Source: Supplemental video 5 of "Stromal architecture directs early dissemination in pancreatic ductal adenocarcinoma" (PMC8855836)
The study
The authors image mouse and human pancreatic tissue to ask whether the arrangement of collagen fibers around ducts is related to how carcinoma cells behave. Mouse tumors come from KPC mice (mutant Kras and p53 in the pancreas) carrying a fluorescent reporter in the carcinoma cells.

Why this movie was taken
Fixed sections give only single time points, so freshly cut live tumor slices (about 300–350 µm thick) were filmed by multiphoton microscopy. Red is the carcinoma cell reporter; cyan is fibrillar collagen, seen without a label by second harmonic generation. The movie legend says KPCT (tdTomato), but the matching figure legend says KPCG (ZsGreen1, shown as red), so the reporter is uncertain. Single panel, no drug treatment mentioned. The printed clock runs from 0 to 420 min, with frames about 20 min apart. The scale bar has no printed length; the related figure montage uses 20 µm, which may not apply here.

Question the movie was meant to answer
How do labelled carcinoma cells in and near ductal structures behave over several hours, in shape, position and relation to the collagen?

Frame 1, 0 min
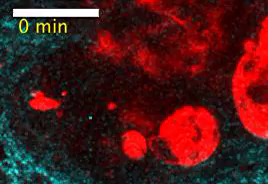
This is pancreatic carcinoma kept alive in a tumor slice, where mutant Kras and p53 drive growth of the duct-like epithelium. Normal duct cells are polarized, holding to one another around a lumen and to a basement membrane at their base. Oncogenic KRAS is reported to bias extrusion basally, so that living cells enter the stroma (PMC12698634), where fibroblast-made collagen may confine or guide them. The reporter shows only carcinoma cells, and second harmonic signal shows only fibrillar collagen, so fibroblasts, immune cells and basement membrane go unseen. The legend describes partially and fully extruded single cells here; the movie asks whether such cells hold their shape and place or move relative to the collagen.

At the start, the carcinoma cells are in several states. A curved, duct-like structure at one edge encloses unlabelled spaces, probably lumen. Nearby, a smooth round body with small dark inclusions adjoins a faint-rimmed compartment and a smaller round body. If the magnification matches the companion movies, whose bars are labelled, this bar is about 50 µm. The larger body would then be about 35 µm across, so probably a multicellular duct profile, and the smaller one about 15 µm, the size of one cell. Farther off, an irregular carcinoma cell about 18 by 10 µm lies apart, with a spot of collagen at its outer end and small labelled particles nearby that may be debris. Collagen is densest around the periphery, while the space between holds little fibrillar collagen and could be lumen or unlabelled cells. One frame cannot show whether anything is migrating.

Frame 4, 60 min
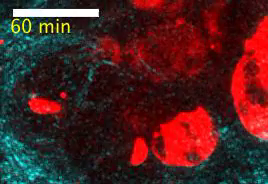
Over this hour the carcinoma cells reshape while mostly keeping their places. The small round body slips a few micrometers toward its neighbor's base by 20 min, then narrows into a tapered teardrop: its far side draws in while the side facing its larger neighbour stays put. Its profile shrinks by about a third by 60 min, so the cell is either thickening in depth or partly leaving the plane. The larger body loses its smooth upper outline, becoming flattened on one shoulder and angular at the top by 60 min, yet its base holds position. This probably reflects actomyosin contraction and changing adhesion, with the unlabelled compartment in the larger body narrowing as labelled cytoplasm shifts around it. The isolated cell smooths into a spindle without travelling, a bright speck of collagen at its outer end throughout. The outer margin of the duct-like structure stays put while its unlabelled spaces change.

Thin collagen fibers now cross the interior, correcting the impression that it was nearly fiber-free. They appear within 20 min, and the fainter cells above change too, so slow focal or tissue drift is likelier than new collagen assembly. Drift could also account for part of the cells' reshaping. Directed migration is not yet evident.

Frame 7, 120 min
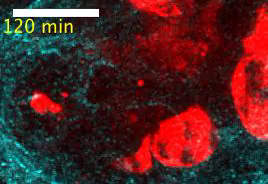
The small carcinoma cell beside the larger body switches from drawing in to spreading, the clearest active behavior so far. Still a compact half-moon at 80 min, by 100 min it has sent a narrow process up along its neighbor and a broader foot the opposite way, into the stroma. By 120 min the gap to the neighbor has narrowed to a thin, partly bridged cleft, and the foot reaches further, with a fainter tip. Actin-driven protrusion with new adhesion would probably produce this. The neighbor's base and the duct-like margin hold still, which argues against whole-tissue drift, although part of the foot could be entering from another depth.

The larger body fills its pale side compartment with labeled cytoplasm but keeps several dark inclusions, possibly vacuoles, small lumens or nuclei. A thin collagen fiber now arches to its shoulder, though nothing shows the cell following it. The isolated cell pinches into two unequal lobes without travelling; blebbing, contraction or early fragmentation could each explain that. Its outer end again overlaps a collagen fiber tip at 100 and 120 min.

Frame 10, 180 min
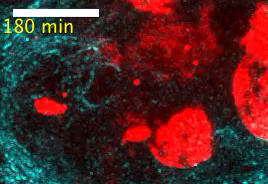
The small carcinoma cell now shifts its body, the first displacement here that looks like motility. At 140 min it stretches along its neighbor's flank, its stromal foot reduced to a thin branch. By 160 min its mass has gathered into an oval farther up the flank, leaving a separate labeled piece near its old base; by 180 min that piece has almost disappeared and the oval lies crosswise with a short tail. Probably the foot failed to anchor and actomyosin contraction pulled the rear in, perhaps shedding cytoplasm, although the piece could be a process connected out of plane. The neighbor's base stays put, so tissue drift alone does not explain this.

A thin cleft still separates the two at 140 min. The neighbor's edge then projects as a thin flap beside it, and its inclusions shrink. The isolated cell's lobes merge into one smooth spindle, arguing against fragmentation. Its outer end draws a few micrometers in from the collagen fiber there, whose tip stays in place, so the contact loosens. The arched collagen fiber fades, probably leaving focus, so it offers no evidence of guidance.

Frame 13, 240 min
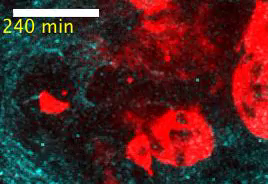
The small carcinoma cell reverses course, so its earlier climb looks more like back-and-forth probing than persistent migration. By 200 min it has become angular, with faint label above it that could be an extension up the flank or a second cell entering the plane. It then rounds against its neighbor by 220 min and, in the fastest step, shifts toward the neighbor's base by 240 min, about 10 µm in 20 min if the bar is 50 µm. A tapered tip points into the stroma, and a faint strand trails behind. Renewed protrusion at the basal end with contraction at the other would probably do this, while the neighbor's base again stays put.

The larger body's central inclusion widens from a speck into an irregular cavity, reversing the earlier shrinkage, and a pocket opens beside its flank flap. This could be vacuole growth, small lumens opening within a cluster, or unlabelled nuclei entering focus; the brief loss of small particles at 220 min shows that depth does vary.

A separate faint labelled strand also appears in the stroma below from 200 min. The isolated cell becomes a wedge with little travel. Its outer end draws in by about 3 µm while the collagen fiber there holds its place, still meeting the cell at 240 min; adhesion is possible, but the cell does not advance along it.

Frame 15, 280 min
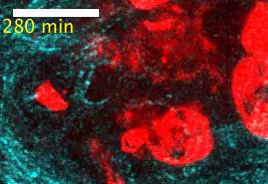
The small carcinoma cell keeps probing without committing to a direction. By 260 min it has lost the basal tip seen at 240 min and broadened into a box, with a foot reaching outward into the stroma, away from its neighbor. By 280 min that foot is gone and the cell is a compact oval abutting the neighbor's flank. Repeated actin-driven protrusion, weak anchorage and actomyosin retraction would probably produce this cycle. Its dark inclusion persists, then becomes a crescent near the outer end: a vacuole or a reporter-excluded nucleus. A separate labelled piece now sits just above it.

The larger body's central cavity breaks up and partly fills while a basal inclusion widens; its base holds still. The arched collagen fiber returns where it lay at 120–140 min and now continues past the body's shoulder, across its labelled profile. It therefore overlies the body or runs between its cells, rather than simply ending at an attachment where the shoulder peaks. The isolated cell broadens, its profile growing by about a third, with its outer end on its fiber and little net travel.

A labelled strand brightens in the stroma below, perhaps an extending carcinoma cell. However, collagen sharpens and a particle vanishes by 280 min, so a depth shift may contribute.

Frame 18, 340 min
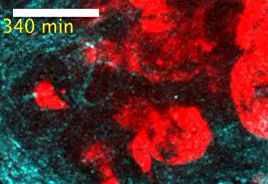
The small carcinoma cell makes another round trip along its neighbor, then stretches out, again changing direction rather than migrating steadily. It shifts up the flank by 300 min, becoming compact and losing its visible inclusion, and returns as a blunt teardrop by 320 min. In the fastest step, by 340 min, it lengthens into a spindle that hugs the flank, with a tip extending past the neighbor's base. Actin-driven extension along a cell surface would probably do this, with the neighbor rather than collagen as the likely track.

The larger body's top becomes notched, and by 340 min a cleft runs toward its enlarged interior cavity, while its base stays put. At 300 min the arched collagen fiber crosses the body, and the later cleft runs beside that line, a few micrometers toward the small cell. The separating lobes could be cells opening around a lumen, or two adjoining duct lobules cut at a new depth; no cell borders are labelled to decide.

The isolated cell rounds, then regains a tapered tail, its outer end still on the collagen fiber. The stromal strand's head broadens, but changing depth could contribute.

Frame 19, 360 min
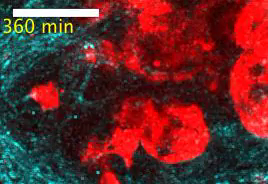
The small carcinoma cell makes its largest spread yet, turning from a spindle hugging its neighbor's flank into a broad, many-armed shape within 20 minutes. It keeps its tip near the neighbor's base and stays joined higher up, but a wedge-shaped gap opens between them lower down. A new arm reaches into the stroma and meets the head of the labelled strand. The concave edge between arm and tip suggests actomyosin tension between anchored points, with actin-driven protrusion probably extending the arm. This weakens my idea that the neighbor's surface is its main track.

The labelled area grows too much for simple stretching, so a second cell or deeper cytoplasm may have joined the profile. The strand's neck fades, the paler compartment above gains a brighter rim, and inclusions sharpen in the duct-like structure, so a depth shift probably contributes.

The larger body's cleft partly fills while its base holds, so the opening is not progressive. The isolated cell retracts its tail, still touching its collagen fiber.

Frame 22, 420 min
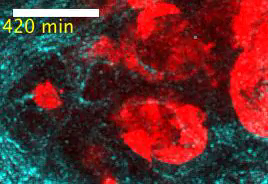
The small carcinoma cell abandons its spread and packs back against its neighbor, so even its largest protrusion did not become escape into the stroma. By 380 min it has pulled away from the stromal strand's head and become a blunt block, suggesting that their meeting was brief contact or overlap rather than one continuous cell. It spreads again by 400 min, with short spikes outward and a tip near the neighbor's base. In the fastest step, by 420 min, the outward foot is gone and a smooth wedge completes the cluster's rounded outline. Actomyosin retraction with retained cell-cell adhesion would probably do this.

The larger body's cleft reopens, then labelled cytoplasm partly fills its interior, while its base holds. The collagen arch comes back on the path it had at 260–300 min, over the cluster's top and down through the labelled outline. It is therefore an existing fiber returning to focus, not new confinement, and it may mark a border between two parts of the cluster. The strand's fading and the duct-like structure's changing inclusions fit such a depth shift.

The isolated cell stays compact, draws off its fiber at 400 min and meets it again at 420 min, without travelling. Its profile is larger and rounder than the early spindle. Over seven hours, shape changes far exceed net migration.

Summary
Carcinoma cells in this slice remodel continually but hardly travel. Their movements probably combine actin protrusion, actomyosin retraction and changing adhesion, none of which is labelled. The small cell beside the larger body tapers by 60 min, spreads a foot into the stroma by 120 min, climbs its neighbor's flank by 160–180 min and returns by 240 min. It stretches into a spindle at 340 min, makes its broadest spread at 360 min and packs back against its neighbor by 420 min. The larger body, about 35 µm across if the bar is 50 µm as the companion movies suggest, is probably a multicellular duct profile. Its base stays within a few micrometers while its interior opens and refills. A collagen arch over its top fades in and out of view along one fixed path (120–140, 260–300 and 400–420 min). The isolated cell changes from a spindle to a larger, rounder profile from 260 min, with little travel. The duct-like structure's outer margin holds while its unlabelled spaces change. Changing depth contributes to the interior and collagen changes.

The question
The movie answers partly. Carcinoma cells within and beside duct-like structures change shape over tens of minutes, while net displacement over seven hours is small. The small cell shows this best: foot at 120 min, return at 240 min, spindle at 340 min, spread at 360 min and retraction by 420 min. It ends where it began, beside the duct-like body. The legend speaks of partially and fully extruded cells, which could fit the small and isolated cells, but no extrusion event is seen from start to finish. The relation to collagen is less clear. The isolated cell touches a fiber tip at its outer end from the first frame, on and off, without advancing along it. The arch was already there by 120 min, so its return at 420 min is no sign of new confinement. One plane, 20-minute sampling and one field cannot establish guidance, confinement or typical behavior.

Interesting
1. The cluster's base stays comparatively still while its flank and top remodel (0, 240 and 420 min). Basal anchorage may survive in carcinoma; moderately sure of the pattern, unsure of the cause. Stain laminin and integrins, then block integrin β1 during volumetric imaging.

2. The arched fiber runs through the cluster's labelled outline on nearly the same path at 260–300 and 420 min, and the cleft at 340 min opens a few micrometers beside it. The cluster may be two adjoining lobules separated by matrix, cells around a lumen, or a duct passing under the fiber; the fixed path is clear, the interpretation has low confidence. Use membrane and nuclear labels with full z-stacks, then stain the same slice for laminin, ZO-1 and apical markers.

3. The isolated cell sits in a collagen-poor pocket and repeatedly meets and leaves one fiber tip (0, 120, 160, 340, 400 and 420 min). The tip barely moves while the cell's edge shifts by several micrometers, so a strong, lasting tether is doubtful; contact is fairly clear, adhesion is a guess. Stain for focal adhesions and unlabelled neighbors, and sever the fiber by laser while the cell overlaps it to look for recoil.

